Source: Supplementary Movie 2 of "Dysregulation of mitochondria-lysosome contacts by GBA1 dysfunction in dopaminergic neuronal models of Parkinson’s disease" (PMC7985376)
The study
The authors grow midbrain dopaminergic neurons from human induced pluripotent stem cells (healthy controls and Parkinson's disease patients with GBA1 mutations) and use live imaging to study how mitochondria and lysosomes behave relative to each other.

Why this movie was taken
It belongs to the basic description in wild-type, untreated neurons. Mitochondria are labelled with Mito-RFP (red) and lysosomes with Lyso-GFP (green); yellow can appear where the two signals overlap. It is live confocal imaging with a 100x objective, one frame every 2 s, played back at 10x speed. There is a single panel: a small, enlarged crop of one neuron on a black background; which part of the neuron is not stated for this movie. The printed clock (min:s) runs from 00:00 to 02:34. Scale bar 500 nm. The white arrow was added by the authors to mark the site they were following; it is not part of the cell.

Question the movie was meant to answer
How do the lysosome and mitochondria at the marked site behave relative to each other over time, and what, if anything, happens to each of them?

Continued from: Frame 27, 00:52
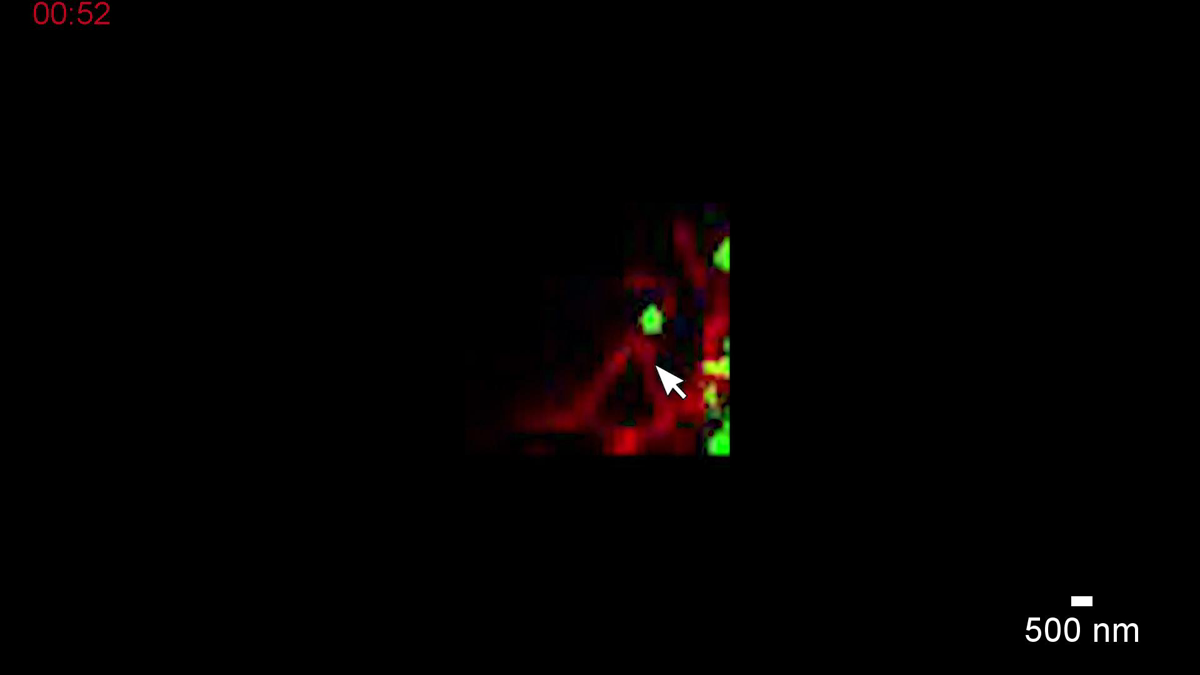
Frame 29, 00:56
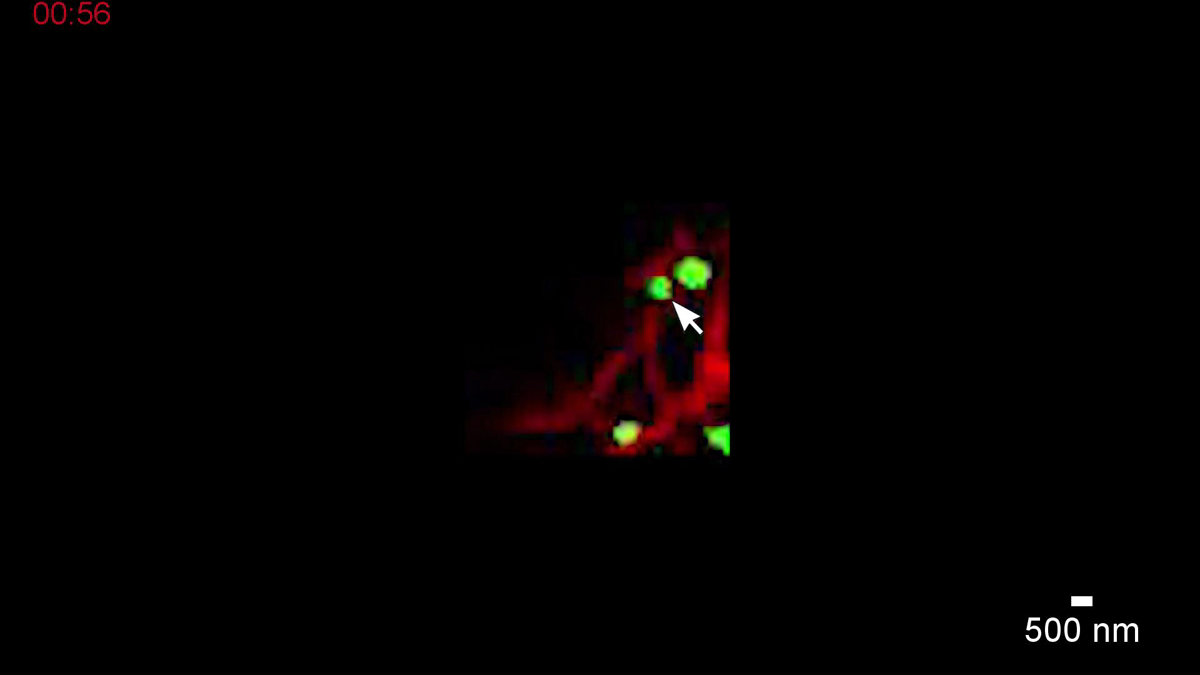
The marked lysosome continues outward but slows, from about 0.5 µm by 54 s to another 0.3 µm by 56 s, ending against Mito-RFP signal at the neighbouring mitochondrion's far end. A fading motor run, drag or a new contact could each explain this.

A Mito-RFP stalk about 1 µm long emerges behind it, faint at 54 s and clear at 56 s, reaching from the junction of the shaft and the strand nearly to the lysosome. This fits a contact dragging a mitochondrial tip along, but the existing shaft could simply have come back into focus. The two arms stay joined for 4 s, making chance overlap less likely without proving fusion.

A larger lysosome moves in about 0.8 µm from the crop's edge and stops almost touching the marked one. The marked lysosome gains a small Mito-RFP overlap on that side, too little to show uptake. Another lysosome appears over a mitochondrial spot near the original tubule; its mixed signal probably reflects overlap, since it was absent 2 s earlier.

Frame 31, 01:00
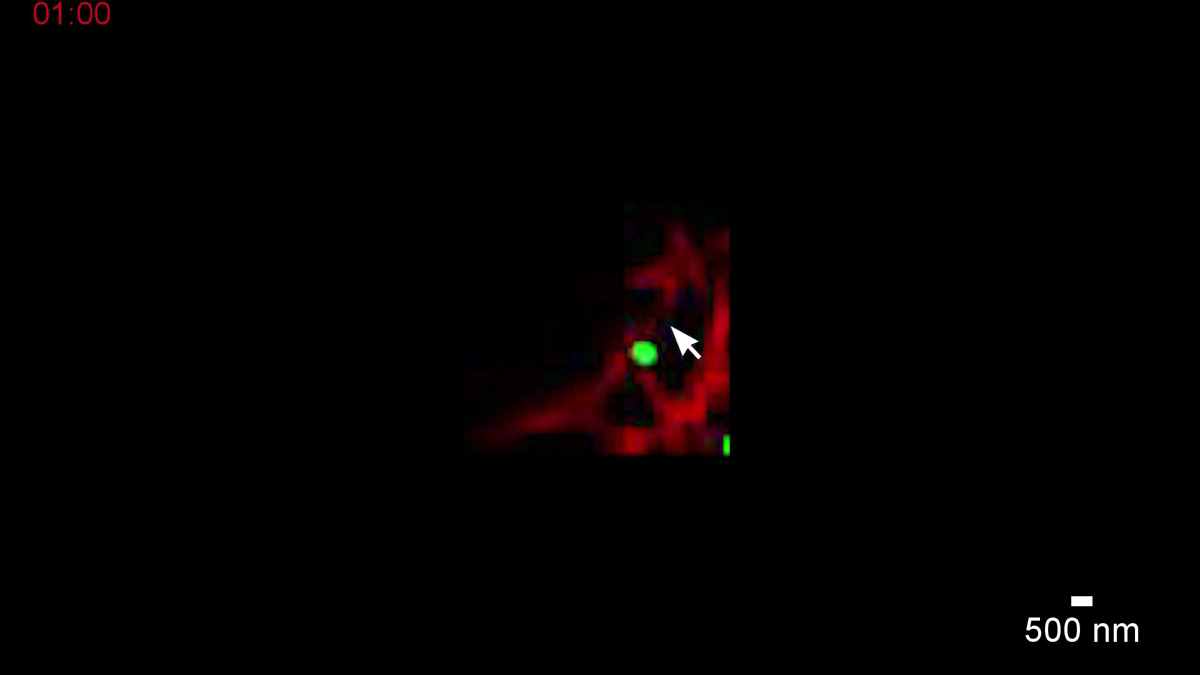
The mitochondrion appears to divide where the marked lysosome sits. Through 58 s a Mito-RFP stalk runs from the joined arms of shaft and strand up to the lysosome at the far-end mitochondrion. By 01:00 the stalk is interrupted: the weakest Mito-RFP along it falls to about half, a short stem stays on the far-end piece, and the lysosome lies at the tip of the other piece, beside the new gap. A stump left on each side fits fission better than one intact tubule sliding away, and in other cells lysosomes mark over half of division events (PMC8429648). Focus loss, or parting of two mitochondria that only touched, could still look the same, and an earlier gap here closed again, so this is a likely but unproven division.

The lysosome holds still through 58 s, then apparently runs about 1.7 µm back by 01:00 (roughly 0.85 µm/s). Motors switching direction, or recoil of the stretched stalk once it gave way with the lysosome still attached, could both do this. Identity is less secure here, because the larger lysosome beside it also vanishes; the returned one's smaller size fits the marked lysosome better.

The mixed overlap, briefly broader at 58 s, is gone at 01:00, arguing against uptake. The lysosome near the original tubule also leaves by 58 s while Mito-RFP stays, so that overlap was probably superposition or brief contact.

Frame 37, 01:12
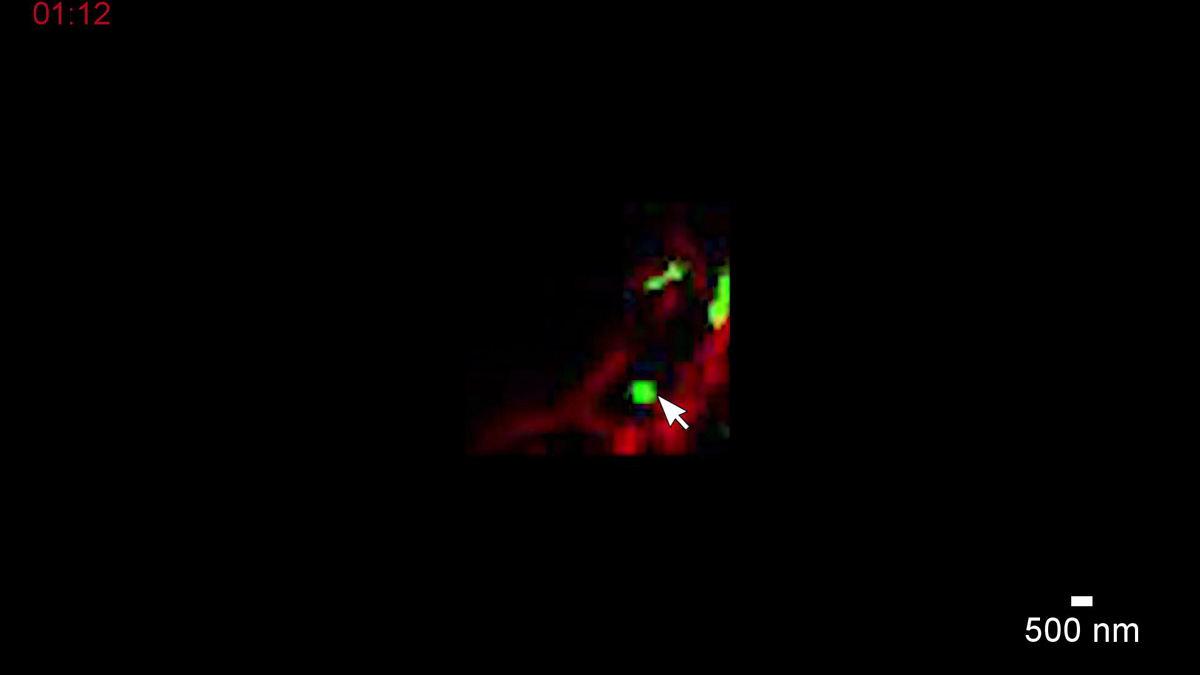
The marked lysosome and the mitochondrial strand beneath it draw back together, as the two sides of the likely division at 01:00 move apart. The lysosome moves about 0.4 µm by 01:02, then roughly 0.15 µm per 2 s, and has essentially stopped by 01:10, about 1 µm from where it lay at 01:00. The strand shortens along the same path: the lysosome sits near its tip at 01:02, and by 01:06 it has largely gone.

This smooth decay is what recoil of a stretched mitochondrial end, still tethered to the lysosome, would produce after its far attachment was cut; slow motor transport with focus loss remains possible. On the other side the far-end mitochondrion keeps its short stem and its link to the third tubule. The gap between it and the neighbouring shaft lasts all 12 s, longer than earlier gaps, strengthening the reading of fission marked by the lysosome, though a dim or out-of-focus link could persist.

The lysosome ends in a dark gap near the original tubule, not clearly redocked, and the small Mito-RFP overlap at 01:08 is transient, so uptake is not shown. At 01:12 an elongated lysosome about 1 µm long suddenly overlies the far-end mitochondrion, and a larger one arrives at the crop's edge.

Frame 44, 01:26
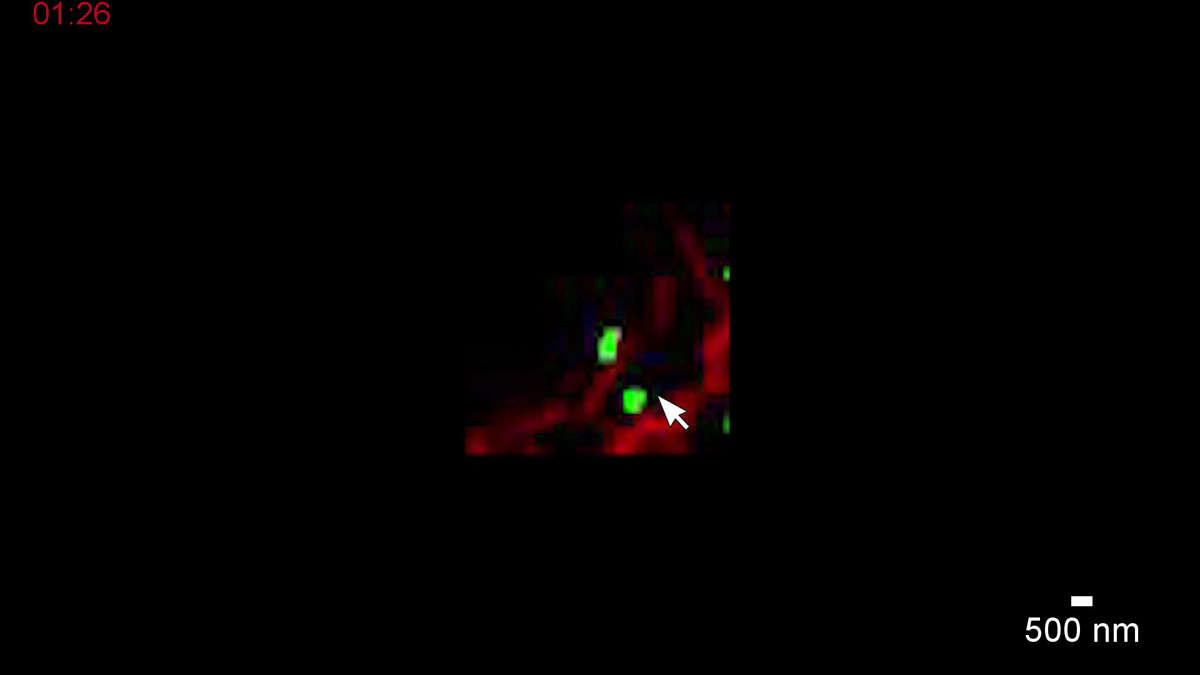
The marked lysosome has entered another long pause, shifting no more than about 0.3 µm over 14 s, so the fast runs have stopped and recoil, if that was the cause, is over. By 01:26 it edges closer to the original tubule, which looks more continuous beneath it. This could be early redocking, but contact is unresolved. The lysosome stays round, with no lasting Mito-RFP overlap and so no sign of uptake.

Transport continues nearby. The elongated lysosome apparently runs about 2.3 µm by 01:14 (roughly 1.1 µm/s, motor speed), then stops beside the neighbouring shaft's tip. It is still elongated at 01:16 while stationary, so motion during the scan cannot explain its shape; it is rounder by 01:20 but elongated again by 01:24–01:26. Its shape therefore fluctuates, from changing tension, a change of tilt, or two overlapping lysosomes. It stays through 01:26, which suggests capture by the mitochondrion or a simple pause. A lysosome stretched along the crop-edge mitochondrion at 01:14 is gone by 01:16, leaving that mitochondrion intact.

The separated shaft and far end come close again: weak Mito-RFP bridges them at 01:14 and at 01:20–01:22, then dims. The likely division at 01:00 thus remains open: the pieces may have touched or rejoined after dividing, or a thin link may have persisted out of focus.

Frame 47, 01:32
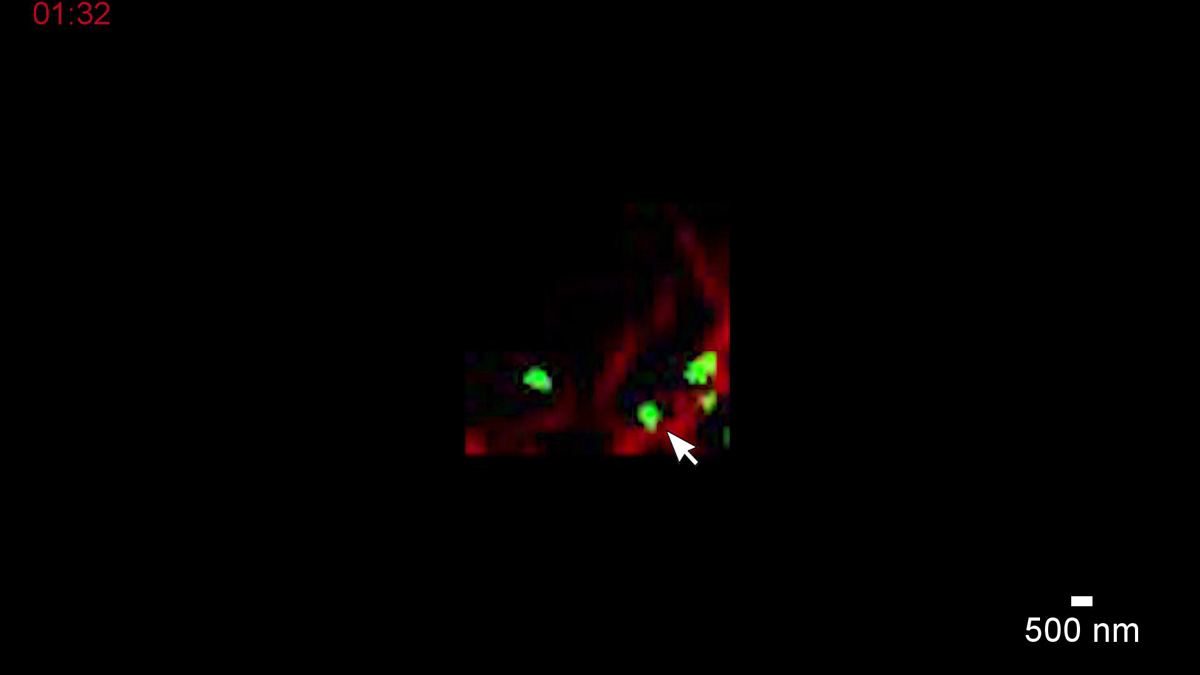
The marked lysosome creeps back onto the original tubule, about 0.5 µm over 6 s in steps of only 0.1–0.25 µm. By 01:32 it directly abuts the Mito-RFP signal, strengthening the redocking I thought possible at 01:26. A re-formed tether, slow motor movement or drift could each bring it there; 2 s at this position cannot show a stable contact. It stays rounded and mostly free of Mito-RFP, so uptake is still not shown, and the tubule beneath it remains intact.

The lysosome at the neighbouring shaft's tip holds until 01:30, then apparently runs about 2 µm by 01:32 (1 µm/s), so its pause was a releasable stop. The shaft it vacates is not cut there, and weak signal now runs on toward the far end. If the two did divide at 01:00, they now lie end to end again; touching, rejoining and a link that never broke cannot be told apart.

Two lysosomes appear against the crop-edge mitochondrion, hinted at by 01:30 and bright by 01:32. Their mixed signal is too new to distinguish contact from overlap.

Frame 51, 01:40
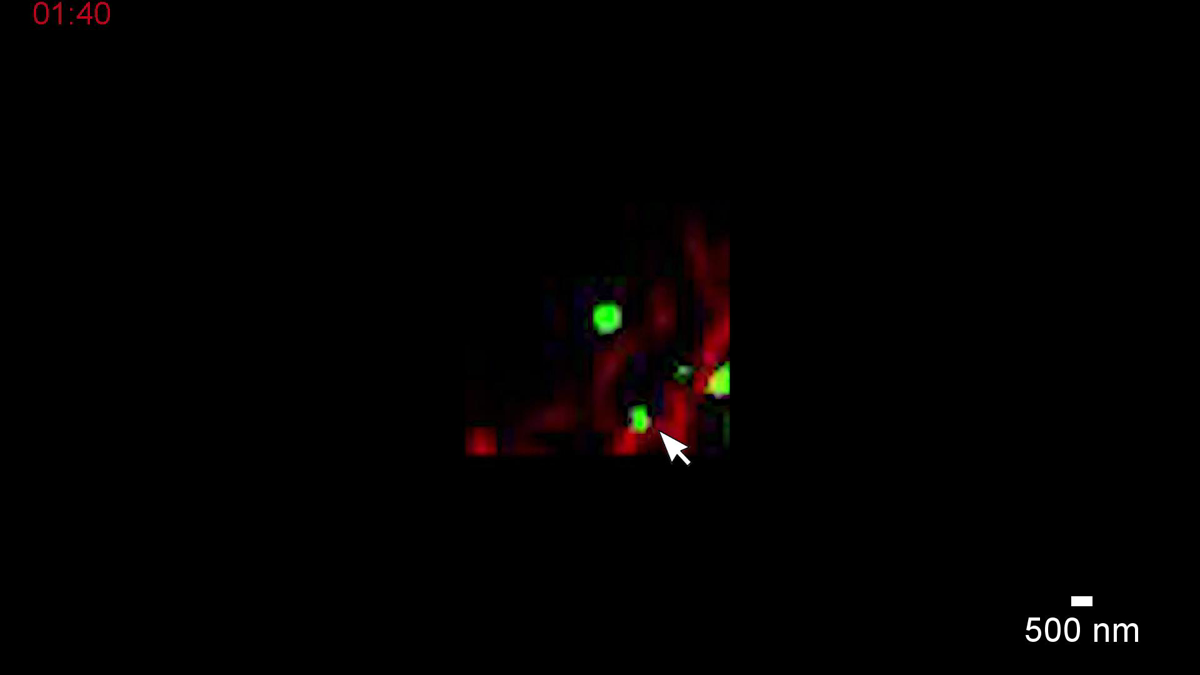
The marked lysosome stays with the original tubule for another 8 s, shifting only about 0.3 µm along it, so the contact I called too new at 01:32 now looks like redocking. A re-formed tether would explain this, although a motor pause beside the tubule would look the same.

At 01:34 the lysosome briefly covers about twice its usual area, with a mixed edge over the tubule, but it is back to its usual size by 01:36. A second lysosome passing over or touching it is likelier than swelling or uptake, and nothing suggests lasting fusion. By 01:40 the tubule looks thinner or notched beside it; fission there is possible, but one frame cannot show it.

Around them, lysosomes keep exchanging partners. The larger one at the crop-edge mitochondrion is gone by 01:34, while a small mixed spot apparently shifts about 0.7 µm toward the marked lysosome by 01:36 and then withdraws or fades, which favours brief contact or overlap. By 01:40 another lysosome appears beside the neighbouring shaft, which remains uncut.

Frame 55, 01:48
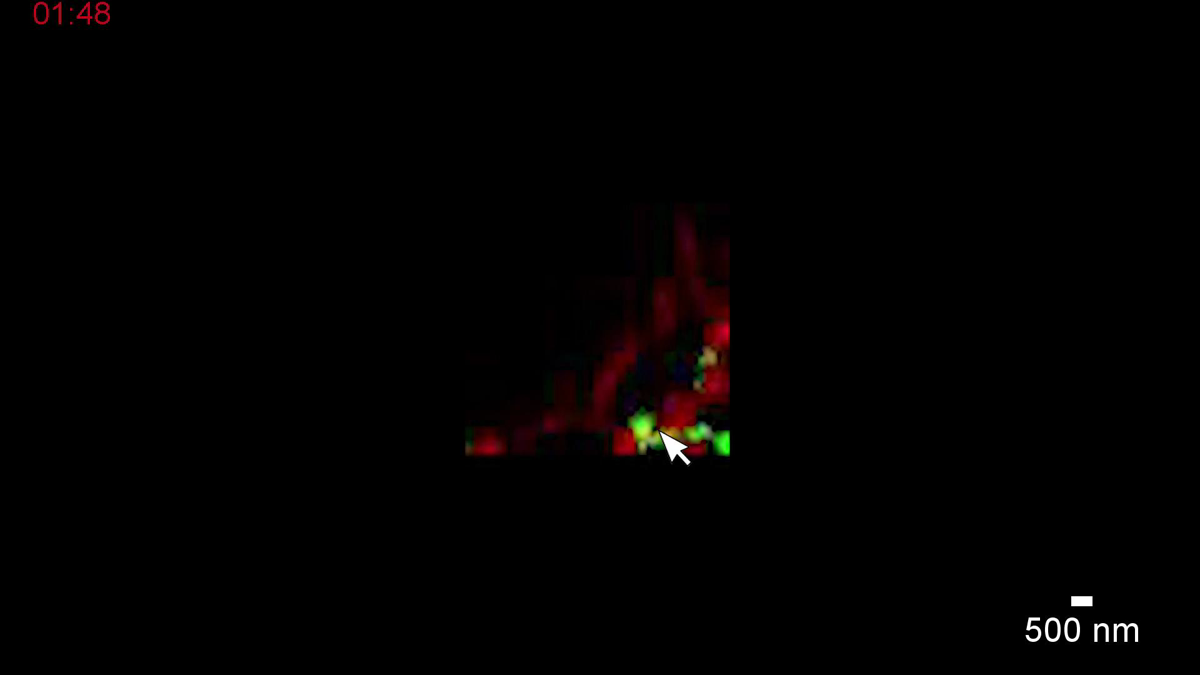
The marked lysosome stays at the original tubule for another 8 s, shifting only about 0.2 µm while other lysosomes run past at motor speed, which further supports redocking. The larger lysosome at the crop edge apparently runs about 1.1 µm inward by 01:42. At 01:44 the marked site suddenly holds an elongated Lyso-GFP body, but by 01:46 it is a small round lysosome again. A passing or kissing encounter fits better than lasting fusion between lysosomes.

By 01:48 a chain of partly mixed Lyso-GFP signal links the marked site to the crop edge, probably several lysosomes, or one elongated one, lying over the tubule. The marked lysosome also overlaps Mito-RFP more, but for too short a time to show uptake. Mito-RFP persists on both sides of it, leaving the fission suspected at 01:40 unresolved.

The lysosome beside the neighbouring shaft runs about 2 µm by 01:42 (1 µm/s), then disappears, leaving the shaft intact.

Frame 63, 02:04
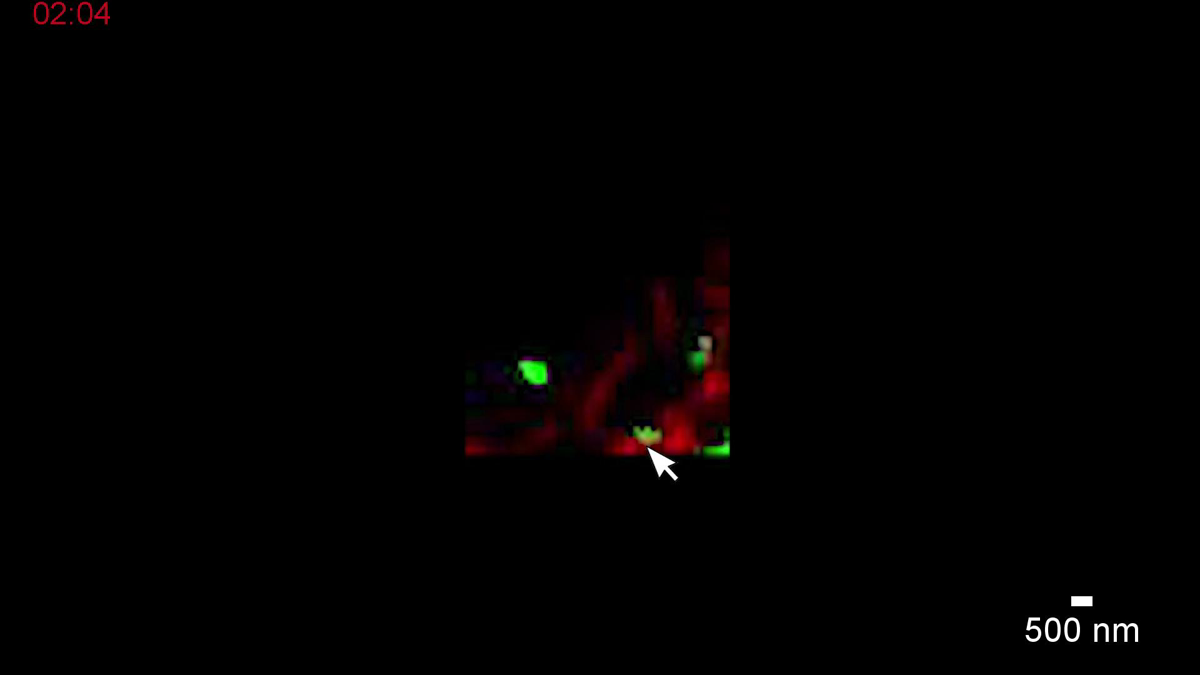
The marked lysosome keeps its partnership with the tubule and then settles into it. It holds within about 0.1 µm through 01:58, shifts about 0.4 µm into line with the tubule by 02:02, and slides a similar distance along it by 02:04. With 32 s beside the same mitochondrion, a re-formed tether looks likely, though a slow motor pause remains possible.

By 02:04 the lysosome is flattened and largely mixed with Mito-RFP, lying between two brighter tubule segments. It could be sitting across a thinned, fission-prone stretch, but Mito-RFP persists beneath it, so division is unproven; lying over the tubule explains the mixing better than sudden uptake.

The chain of Lyso-GFP clears by 01:54, leaving the marked lysosome small, which supports passing contacts over lysosome fusion. A larger lysosome lingers at the crop edge. Another, almost 0.9 µm wide, appears near the neighbouring shaft at 02:00, shows only faintly about 1 µm along the shaft at 02:02 and, if the same, lies nearly 2 µm further on and clear of mitochondria by 02:04. That averages at least 0.6 µm/s, so motor transport continues around the stable pair.

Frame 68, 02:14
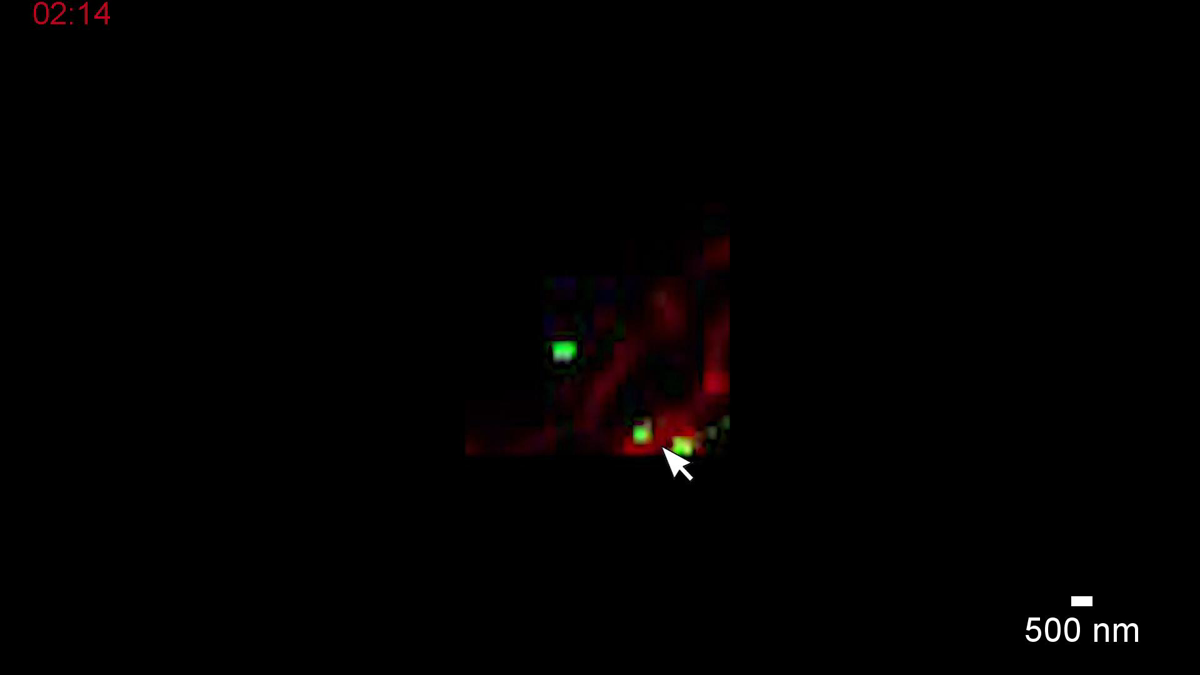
The marked lysosome stays docked on the tubule, within about 0.2 µm for 10 s, extending its partnership to over 40 s and further favouring a re-formed tether over a motor pause. It rounds up by 02:08, so the flattened look at 02:04 was probably a tilt or superposition. Its Mito-RFP overlap peaks at 02:10 and has eased only partly by 02:14. The lysosome does not grow and the tubule beneath it persists, so lying over the tubule still explains the overlap better than uptake, but the two cannot be fully separated here.

A second lysosome now joins the same mitochondrion, hinted at by 02:10 and bright by 02:12, about 1 µm along the tubule. It could have come in from the crop edge or risen into focus; 2–4 s cannot prove contact. The Mito-RFP segment between the two lysosomes, where the arrow now points, persists without a gap, so fission is not shown at this site.

Elsewhere, a lysosome near the neighbouring shaft looks almost 1 µm wide at 02:08–02:10, then small at the same place by 02:12. Two overlapping lysosomes separating, or a focus change, fit better than shrinkage.

